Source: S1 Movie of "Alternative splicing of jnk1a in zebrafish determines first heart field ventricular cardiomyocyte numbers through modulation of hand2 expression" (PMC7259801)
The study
The authors make zebrafish lines lacking the kinase genes jnk1a and/or jnk1b, using CRISPR-Cas9, and examine how the embryonic heart forms and works with and without them.

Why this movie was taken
It is the wild-type control for live recordings of heart function at 72 hours post fertilisation; a companion movie shows a jnk1a mutant. The caption calls it a dorsal view of the heart. The embryo is alive, positioned on 1% low-melting-point agarose containing 0.2% Tricaine (an anaesthetic), and filmed on an inverted microscope with DIC, a transmitted-light method. The image is greyscale, with no fluorescent marker, in a single panel. At this stage the zebrafish heart has one atrium and one ventricle; neither is labelled in the frames. The methods give a camera rate of 127 frames per second at 640 x 480 pixels; whether the file keeps every captured frame is not stated. No clock or scale bar is visible in the frames shown.

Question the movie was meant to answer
How do the walls of the heart chambers move during the heartbeat in a normal embryo at this stage, and how regular and how fast is the beat?

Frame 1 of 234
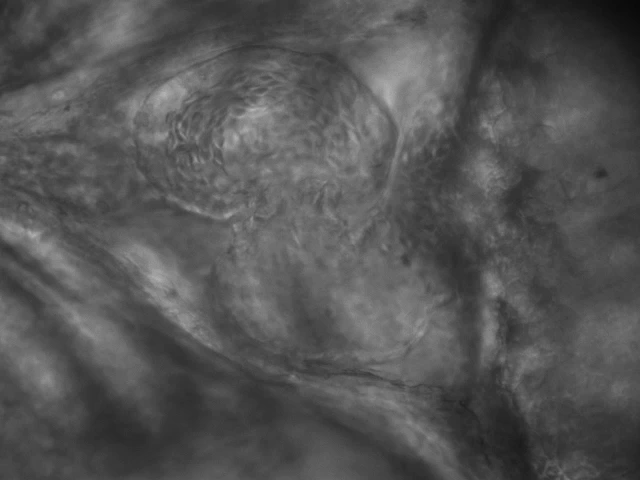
A two-chambered embryonic heart is being filmed inside its pericardial cavity. Blood enters the atrium from the sinus venosus, crosses the atrioventricular canal into the ventricle, and leaves through the outflow tract. In zebrafish generally, pacemaker cells at the venous pole start each beat; excitation sweeps the atrium, slows at the canal, then activates the ventricle. Calcium release drives sarcomere shortening in the cardiomyocytes, so the chambers contract in turn, while the endocardial cushions or early valve leaflets limit backflow.

The sharply outlined, rounded chamber is probably the ventricle: a broad layer of tissue seems to separate its outer contour from a coarsely textured interior, which may be myocardial cells, early trabeculae, packed blood cells or a mixture. The fainter, thin-edged chamber joined to it is probably the atrium, and the narrowed, folded tissue between them would be the canal. Wall motion and the order of filling should test these assignments.

The presumed ventricle has a smooth, convex wall, consistent with a filled, relaxed chamber. The presumed atrium is almost clear of resolvable blood cells and its shoulders beside the canal are drawn in, so it is probably near its emptiest, but one frame cannot fix the phase. The wild-type recording will show how far the walls move and how regularly, providing the baseline for the jnk1a mutant; tricaine may itself slow the beat.

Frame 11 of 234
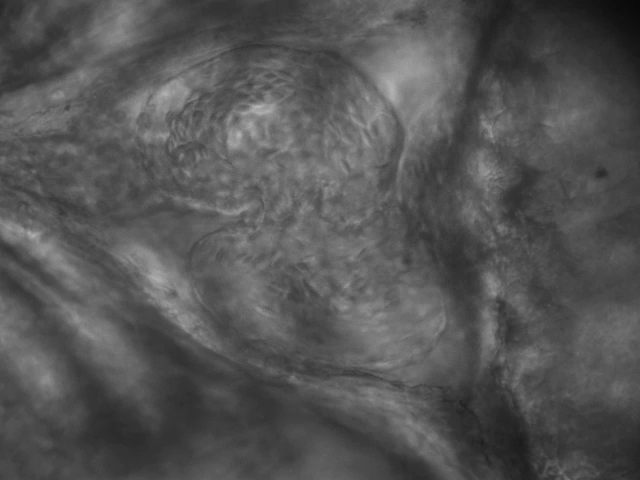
The atrium is relaxing and filling while the ventricle stays large. The thin-walled chamber's free walls bulge outward on both sides, and the cleft beside the canal sharpens as the atrial shoulder rounds up against the ventricle. Its interior, smooth at first, becomes streaked and then grainy as blood cells enter quickly and then slow enough to be resolved. Once they can be followed, the cells move from the side away from the ventricle toward the canal side, as expected for inflow from the sinus venosus; no cells are seen coming back through the canal, though a small early leak would be missed.

The ventricle's free side wall moves slightly outward while its opposite, outflow-side margin and canal-side edge begin to shift inward, which could be a small displacement of the chamber or the first uneven shortening. In the vessel beyond that margin, probably the outflow tract, blood cells seem to drift toward the heart at first and away from it by the end, so ejection may be starting. A full ventricle beside an expanding atrium fits the moments just after atrial systole, around the start of ventricular contraction, and supports the chamber assignments. If every captured frame was kept, this filling took about 80 ms; an abrupt early step suggests that a few were not.

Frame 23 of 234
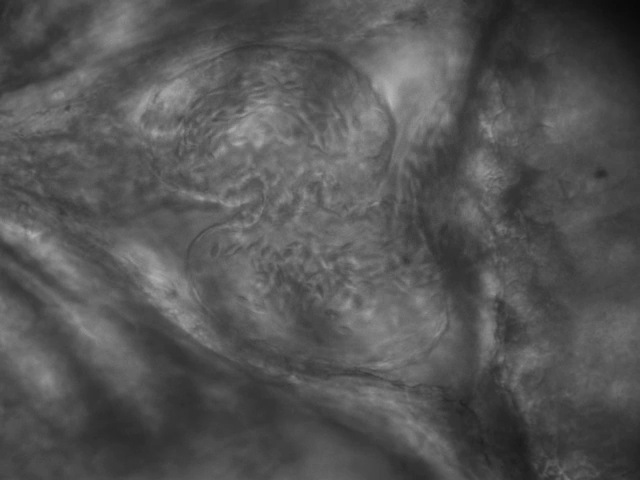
The ventricle is now contracting and ejecting, while the atrium goes on filling at a slower pace. The outflow-side margin leads, moving inward through the first half of the interval while the free side wall still bulges; the free wall follows from about frame 16. The coarse interior is drawn into curved bands, as expected if cardiomyocytes shorten and squeeze the lumen. The far convex margin barely moves, so the shortening looks uneven in this plane. In the vessel beyond the outflow-side margin, probably the outflow tract, blood flickers past too fast to follow cell by cell, mostly away from the ventricle.

The atrium widens only slightly more, its shoulder rounding beside the canal. Individual elongated cells, probably erythrocytes, become distinct inside it, consistent with inflow slowing as the thin wall nears its limit.

At the canal, the folded tissue lip thickens and curls more clearly opposite the tissue on the other side. This is probably endocardial cushion tissue being pushed together by ventricular pressure, although closure cannot be confirmed. If all frames were kept, this took about 95 ms.

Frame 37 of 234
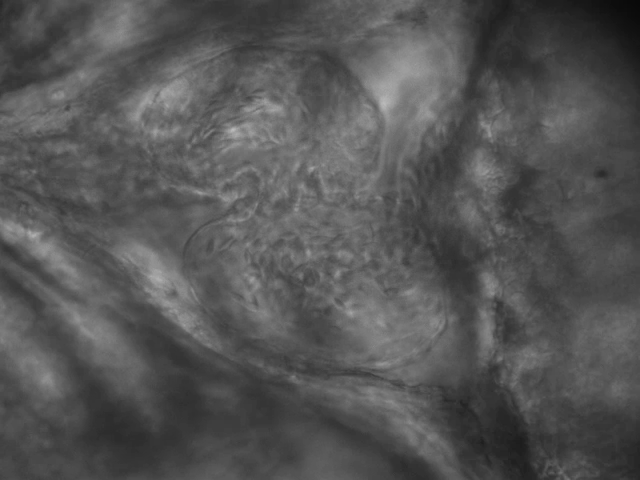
The ventricle is still in systole, and its lumen is emptying. The free side wall keeps moving inward at a fairly steady pace, opening the space between it and the neighbouring pericardial tissue. The far convex margin still hardly moves. Inside, the banded, grainy region shrinks away from the free wall and leaves a smoother zone there. The coarse texture therefore now looks more like packed blood cells in the lumen than myocardium alone, and the smoother zone is probably shortening, thickening cardiomyocyte wall. Tissue moving through the focal plane could contribute. In the probable outflow tract, blood keeps streaming away from the ventricle, still too fast for most cells to be resolved.

The atrium is nearly full: its shoulder bulges only slightly more, and its blood cells become rounder and easier to resolve, suggesting slow inflow or drifting. The folded canal lip stays curled, and no jet of cells back into the atrium is evident, consistent with effective closure. If all frames were kept, this took about 110 ms.

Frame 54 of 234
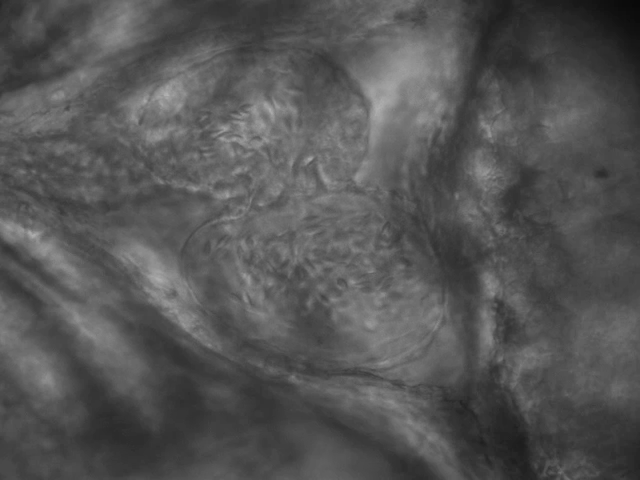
The ventricle is in late systole, and ejection slows and then stops. In the probable outflow tract, blood cells moving away from the ventricle lose speed until they can be followed singly, and stand almost still from about frame 47. The free side wall creeps inward for a few frames more, and the corner where that wall meets the canal pulls in first and then almost stops. Inside, the banded texture breaks up into separate elongated cells, most likely erythrocytes moving slowly enough to be resolved. This strengthens the reading of the coarse region as blood, and suggests that the ventricle does not empty completely.

The atrium is full and not yet visibly contracting. Its outer margins hold while its canal-side roof domes up into the space the shrinking ventricle has left, probably through passive stretch and tissue displacement as the ventricular base withdraws.

The curled canal lip flattens late in the interval. The pressure holding the cushions together may be falling, although shifting of the canal through focus could look similar; no stream across the canal is evident. If all frames were kept, this took about 135 ms, but a step near the end suggests some were not.

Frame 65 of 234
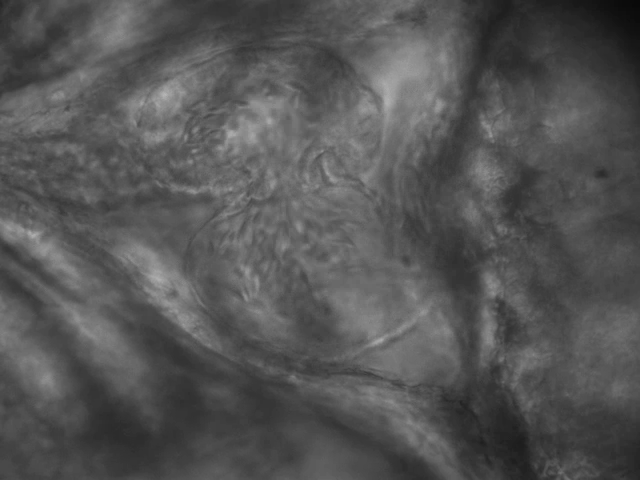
The atrium is now contracting and driving blood through the canal into a relaxing ventricle, the first clear atrial systole in the recording. The ventricle's free side wall turns outward slightly at first, suggesting that relaxation has begun, and widens further as the atrium empties. The atrial wall farthest from the canal draws inward and straightens, while the wall on the opposite side moves less. Atrial blood cells, at first separately resolved, become streaks that fan in toward the canal.

At the canal, the tissue lip remains hooked toward the ventricle as streaks fill the passage beside it, so the cushions have probably parted under atrial pressure. Inside the ventricle, slow, distinct cells give way to a blurred core edged by curved streaks, probably inflow turning along the wall. This supports the chamber assignments.

The uneven wall movement is compatible with contraction spreading from the venous side, but tilt or focal-plane motion could also contribute. If all frames were kept, the interval lasted about 85 ms.

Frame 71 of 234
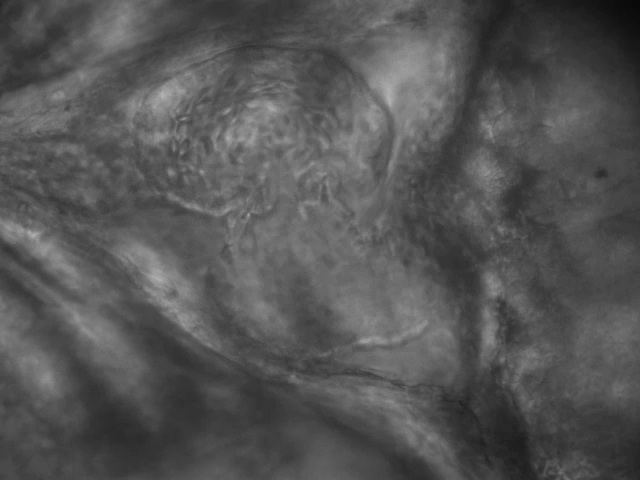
The atrium completes most of its emptying and the ventricle approaches full diastolic volume. Atrial cardiomyocytes are still shortening: the side wall nearest the canal draws inward, while streaked blood cells converge on the canal and thin out until the visible lumen is almost clear of them. Few cells replace them, so venous refilling has probably not begun. The far wall shifts less and finally becomes kinked, perhaps buckling as the chamber shrinks.

The ventricle's free side wall bulges outward, most clearly at the end, and its blurred core becomes concentric arcs of separately visible cells. Incoming blood is probably circulating along the wall and slowing as filling ends.

At the canal, the hooked lip holds its shape through most of the emptying, then refolds into prongs pointing toward the atrium. Falling forward flow may be letting the cushions swing back, but a gap remains and closure is not shown. That last change is abrupt enough that frames may be missing, so the nominal 47 ms may be too short.

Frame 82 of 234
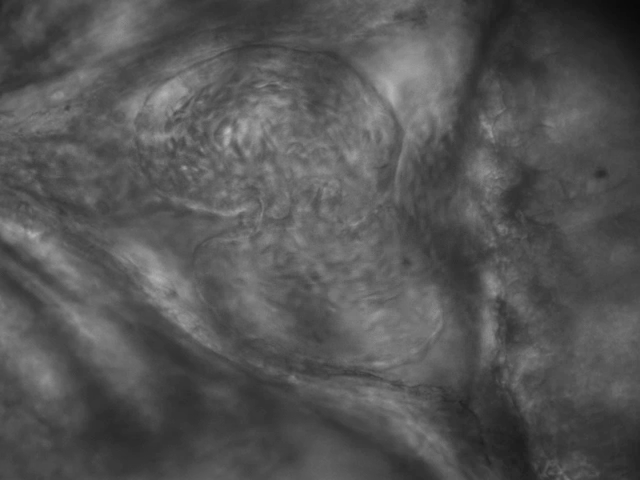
The atrium has finished contracting and is relaxing, and blood is beginning to refill it, so a second cycle is under way. Its far wall, kinked inward at the end of systole, first unbends slowly and then rounds outward, while the opposite shoulder swells back beside the canal. The lumen stays nearly clear while the wall starts to recoil. Streaks then appear near the far wall and spread through the chamber, probably erythrocytes drawn from the sinus venosus as cardiomyocyte calcium falls and the stretched wall springs open.

The ventricle still enlarges: its free side wall moves out by roughly a quarter of its full stroke after the atrium has emptied. Meanwhile blood cells in the probable outflow tract, which had stood still through atrial systole, drift back toward the heart. Some outflow blood may therefore be returning to the ventricle before ejection, although the crossing point is not resolved. At the canal, the prongs soften and one lip curls back into a loop. The cushions may be coming together, but some reflux through the canal cannot be excluded.

This state resembles the early atrial filling at the start of the recording, giving a rough cycle of 70–80 frames. If all frames were kept, that is about 0.6 s, or roughly 100 beats per minute, but abrupt steps suggest missing frames, so the true rate is probably lower; one cycle cannot show regularity.

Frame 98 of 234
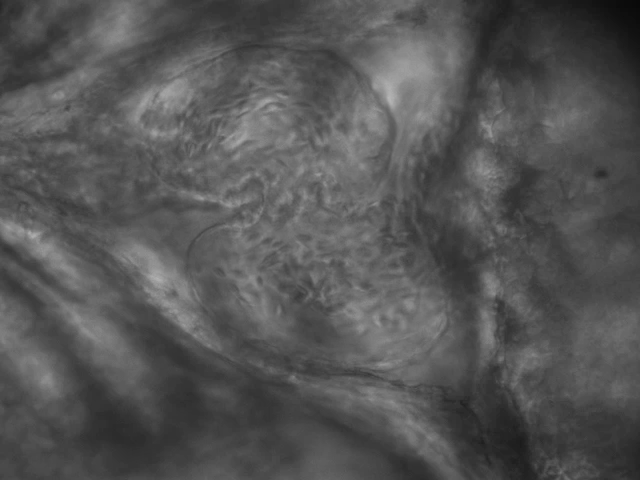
The ventricle enters its second systole while atrial filling slows. The outflow-side margin moves inward first, from about frame 85, while the free side wall holds near its fullest position; the free wall then draws inward, increasingly at the end. This order, also present in the first beat, could be shortening that starts near the outflow or a small shift of the whole chamber. Blood cells in the core change from a blurred patch to curved streaks, probably accelerating as cardiomyocytes squeeze the lumen. In the probable outflow tract, cells that had been drifting toward the heart reverse and by the end run rapidly away from it, so ejection is under way.

The atrium gains most of its remaining width early. Its streaks resolve into separate erythrocytes before the free wall moves much, consistent with falling inflow speed. At the canal, the lip thickens and curls into a beaded hook over the same frames in which the outflow-side margin moves. Rising ventricular pressure may be pressing the cushions together, but a seal is not shown.

The sequence repeats the first beat, again about 75 frames apart. This shows a repeatable pattern, though frames appear to be missing and regularity needs more cycles. If all frames were kept, the interval lasted about 125 ms.

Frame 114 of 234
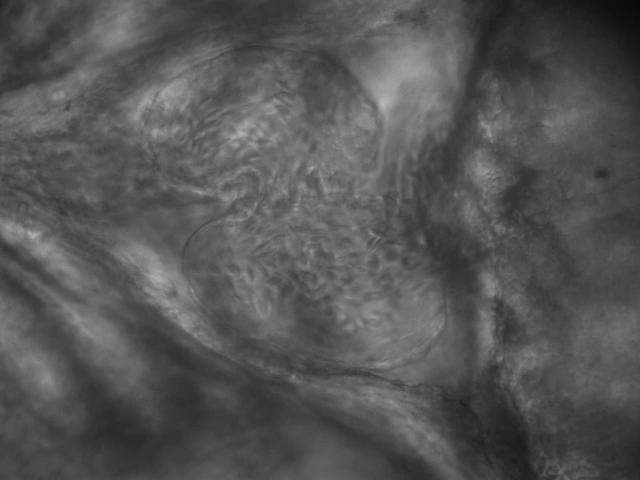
The ventricle continues its second systole, squeezing blood from its lumen while the atrium holds a nearly full load. The free side wall moves steadily inward and its canal-side corner follows, widening the space beside it, whereas the far convex margin hardly shifts. A smoother zone grows between this wall and the streaked blood core, repeating the first beat. It probably reflects cardiomyocytes shortening and thickening as blood leaves, though some tissue may be crossing the focal plane. In the probable outflow tract, blood streams away from the ventricle throughout, at first too fast to follow and by the end slow enough for single cells to be traced. Curved streaks in the core likewise give way to shorter, more separate cells, so ejection is passing its peak.

The atrial shoulder swells only slightly, and its erythrocytes stay individually resolved. The canal lip stays hooked, with no obvious jet back into the atrium, consistent with the cushions resisting ventricular pressure, but not proof of a seal.

This matches the first systole about 75 frames earlier, supporting a repeatable contraction pattern. If all frames were kept, the interval lasted about 125 ms.

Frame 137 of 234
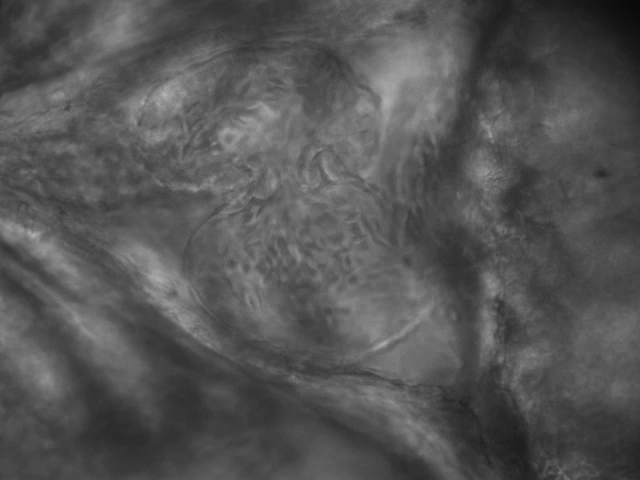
The ventricle finishes its second systole and begins to relax, then the atrium contracts and starts the next filling. In the probable outflow tract, cells leaving the ventricle slow steadily and come to rest by about frame 124, marking the end of ejection. The ventricular free wall creeps inward a few frames longer, its canal-side corner rounding off, while blood cells inside stay resolved, so blood is left behind. The full atrium's roof domes gently toward the withdrawing ventricular base, as in the first beat.

Atrial systole appears only in the last few frames: the far wall pulls in and straightens, and the roof beside the ventricle slopes inward, while the opposite wall barely moves. The ventricular wall turns outward and its core blurs, consistent with inflow. The curled canal lip flattens beforehand; then the opposing prong bends into a hook reaching into the ventricle beside a smeared passage, probably cushions parted by atrial pressure.

The atrial change is abrupt enough that frames are probably missing. Its onset falls about 77 frames after the first, similar to the earlier spacings, though missing frames make this a lower limit.

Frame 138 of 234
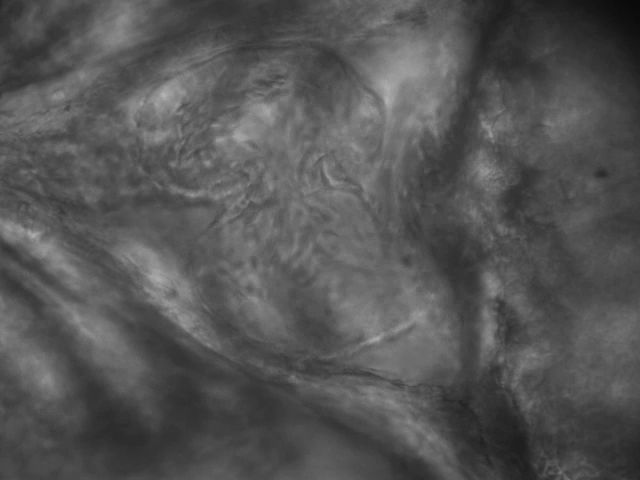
The atrium moves into forceful systole, and blood now rushes through the open canal into the ventricle. The atrial side wall opposite the canal lip, still rounded a frame earlier, loses its crisp arc as the roof beside it slants inward, while the far wall draws in slightly. Atrial cardiomyocytes are therefore probably shortening over most of the chamber, though the faded outline could partly be wall leaving focus.

Atrial erythrocytes that were separately resolved become streaks fanning toward the canal, which marks the start of fast emptying. The passage widens as the cushion tissue on its two sides moves apart, consistent with atrial pressure holding it open. Separate cells in the ventricular core blur and its free side wall moves outward a little, as expected when inflow stretches relaxing myocardium.

This repeats the first beat's filling pattern. The nominal interval is only 8 ms, so large a change that frames are almost certainly missing here, and the true interval was longer.

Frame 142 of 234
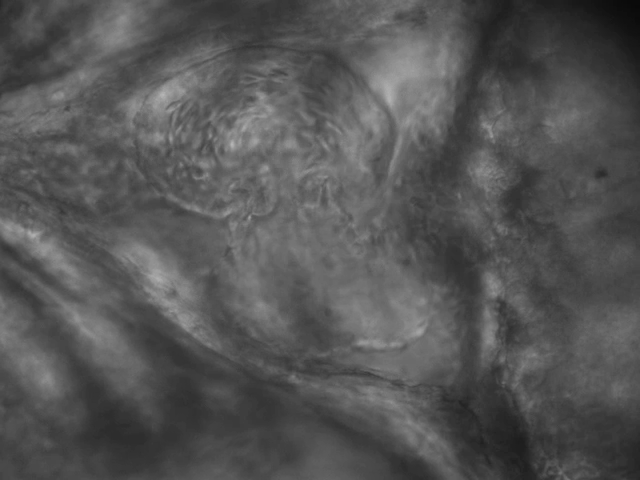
The atrium completes its second visible emptying and the ventricle approaches full diastolic volume. The last streaming erythrocytes leave the atrium, whose lumen becomes almost clear, so contraction is outpacing venous return. Its far wall stays straight until late, then kinks, probably buckling as the chamber shrinks. The ventricle's free side wall rounds outward, and its blurred core becomes concentric arcs of separate cells, probably inflow circulating along the wall and slowing.

The canal also shifts toward the atrium as the ventricular base lengthens, the reverse of its withdrawal in systole. One cushion lip rounds into a loop bulging into the ventricle and the other narrows into a prong. A gap remains between them, so closure is not shown.

Almost nothing changes in the final frame, consistent with filling nearing its end. The kinked-wall state recurs about 71 frames after the first, close to the earlier spacing, but this emptying spans so few frames that skipped ones still limit the rate estimate.

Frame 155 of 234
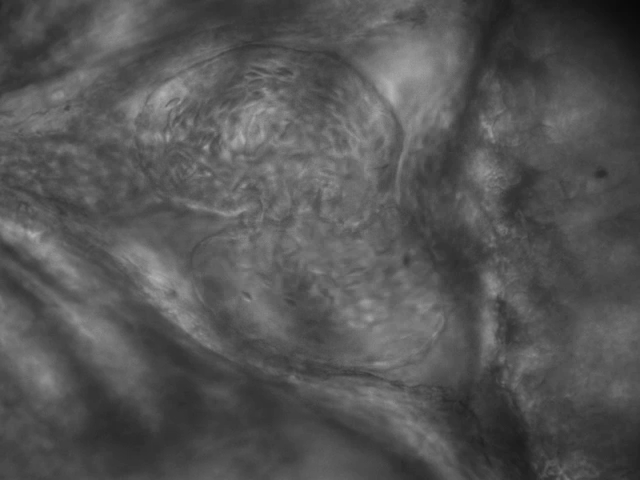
The atrium relaxes and starts to refill, opening the third cycle in this recording. Its wall recoils first: the kink in the far wall smooths out and the shoulder beside the canal begins to round while the lumen stays almost clear. Streaks then appear on the far-wall side, away from the canal, and soon break up into separate erythrocytes across the chamber. That order fits elastic recoil and falling cardiomyocyte calcium lowering atrial pressure, so that blood is drawn in from the sinus venosus. The site of the first streaks makes reflux through the canal an unlikely main source, though a small leak would not be seen.

In the probable outflow tract, blood cells that had been at rest accelerate back toward the heart and can be followed for about ten frames. Over the same interval the ventricle's free side wall moves further out, by about a fifth of its stroke. Some outflow blood is therefore probably returning to the relaxed ventricle before its outflow valve seals, although late inflow through the canal could also contribute. Ejection has not started. At the canal, the loop and prong blur into a more continuous band, so the cushions are probably coming together.

A similar state occurred about 73 frames earlier, as expected for a repeating cycle.

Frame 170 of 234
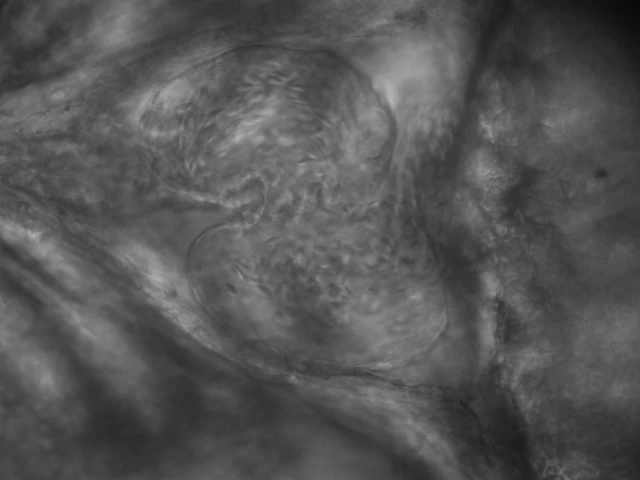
The ventricle begins its third systole in this recording while atrial filling tails off. The outflow-side margin moves inward first, from about frame 156, while the free side wall stays fully bulged; the free wall then draws inward at a gentle, fairly steady pace as the other margin comes to rest. Blood in the core stretches into curved streaks, and a smoother zone widens behind the free wall, as expected if cardiomyocytes are shortening and thickening. In the probable outflow tract, the backward drift has ended and blood runs fast away from the ventricle.

The canal lip curls into a beaded hook mostly before the free wall moves, but while the outflow-side margin is already moving in. The same order appeared in the second beat. The cushion may therefore respond to the first rise in ventricular pressure, to early shortening elsewhere in the wall, or to falling forward flow. A seal is still unproven.

The atrial wall rounds out only a little more, and its erythrocytes become sharper and more separate, consistent with slowing inflow and no obvious backward jet. Ventricular contraction again starts about 70–75 frames after the previous one, similar in frame count to the last cycle.

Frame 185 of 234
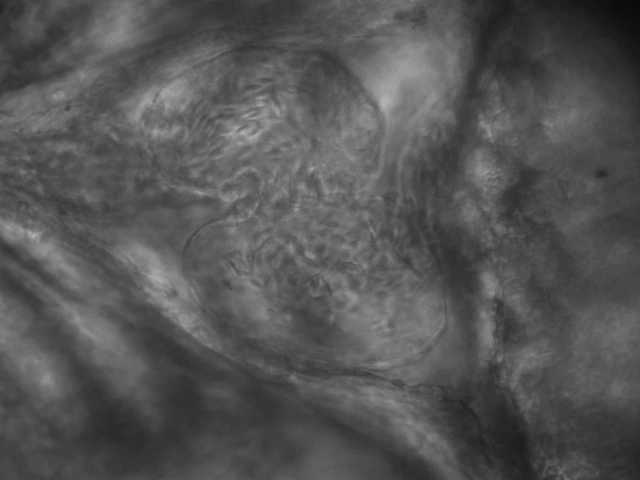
The ventricle is in the middle of its third systole, ejecting blood while the atrium stays close to full. Its free side wall and canal-side corner draw inward together at a fairly even pace, while the far convex margin barely shifts. The smoother zone behind the free wall widens as the blood core shrinks toward the outflow side, as expected if cardiomyocytes are still shortening and thickening. In the probable outflow tract, blood keeps streaming away from the ventricle. Streaks in the core give way to separate elongated erythrocytes later on, so blood there is probably slowing.

The atrial shoulder bulges only slightly more. Erythrocytes become resolvable in the part of the atrium just below the canal, which looked smoother before. They are probably drifting there as the ventricular base withdraws, though cells coming into focus or a slight leak could look similar. The cushion lip stays hooked and no backward jet appears, consistent with effective closure.

The same stage came about 75 frames earlier, so three successive systoles now show a similar pattern and spacing.

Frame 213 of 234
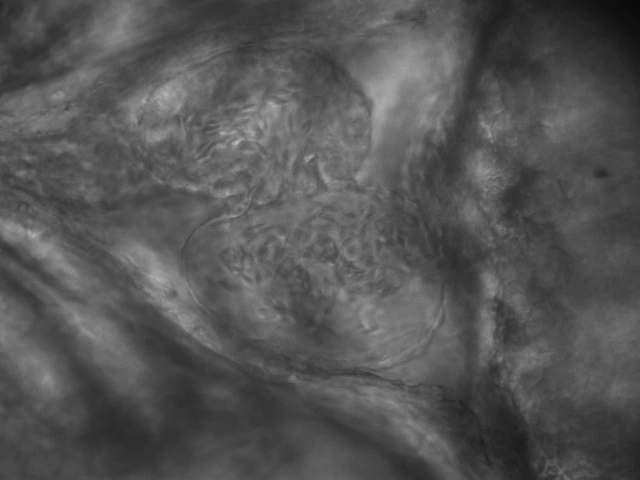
The ventricle reaches the end of its third systole and pauses near its smallest size, while the loaded atrium has not visibly begun to contract. In the probable outflow tract, departing cells slow and come to rest by about frame 197, so ejection ends before the wall stops. The ventricular canal-side corner draws in first and stops around mid-interval; the free side wall follows, slows, holds from about frame 203 and only just starts outward at the end. Cardiomyocyte shortening is therefore probably giving way to relaxation. Erythrocytes stay individually resolved in the core, some in curved rows, so blood is moving slowly and emptying again looks incomplete.

The atrial roof domes into the space vacated by the ventricle, showing a smoother band beneath the canal that is probably stretched wall or cells shifting out of focus. Its other margins remain rounded, with no streaks converging on the canal. The hooked cushion lip lengthens and flattens, as it did before the earlier atrial contractions, perhaps as ventricular pressure falls; valve opening is not shown.

At the previous onset spacing of about 77 frames, the next atrial systole is due about now. If all frames were kept, this took about 220 ms.

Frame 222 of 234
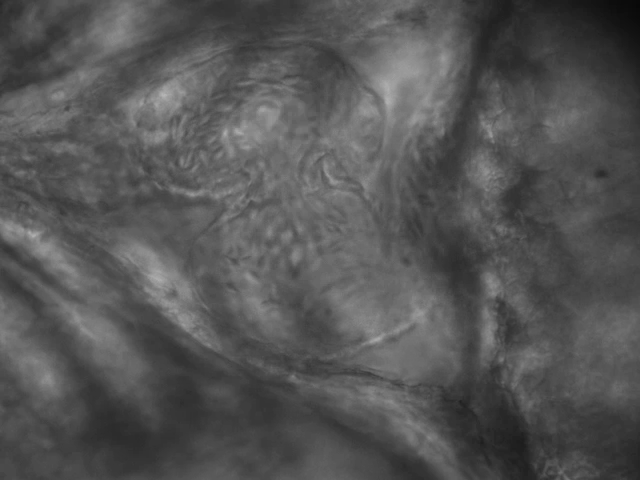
The atrium begins its third systole seen in this recording, driving blood through the canal into a relaxing ventricle. The atrial far wall straightens first. Then the roof beside the ventricle slants inward, and the opposite side wall keeps its rounded outline until the last frame. This order again fits activation spreading across the atrial cardiomyocytes, though tilt could contribute.

Atrial erythrocytes, resolved at first, align into a fan converging on the canal as flow accelerates. One cushion prong lengthens into a hook reaching into the ventricle, and the tissue opposite moves away, leaving a smeared passage that is probably the open canal. In the ventricle, separate cells give way to a blurred core ringed by curved streaks, and the free side wall moves outward, consistent with inflow stretching relaxing myocardium.

Contraction starts a few frames later than I predicted, roughly 80 frames after the previous onset. Frames probably missing there prevent reading this as a slower or irregular beat.

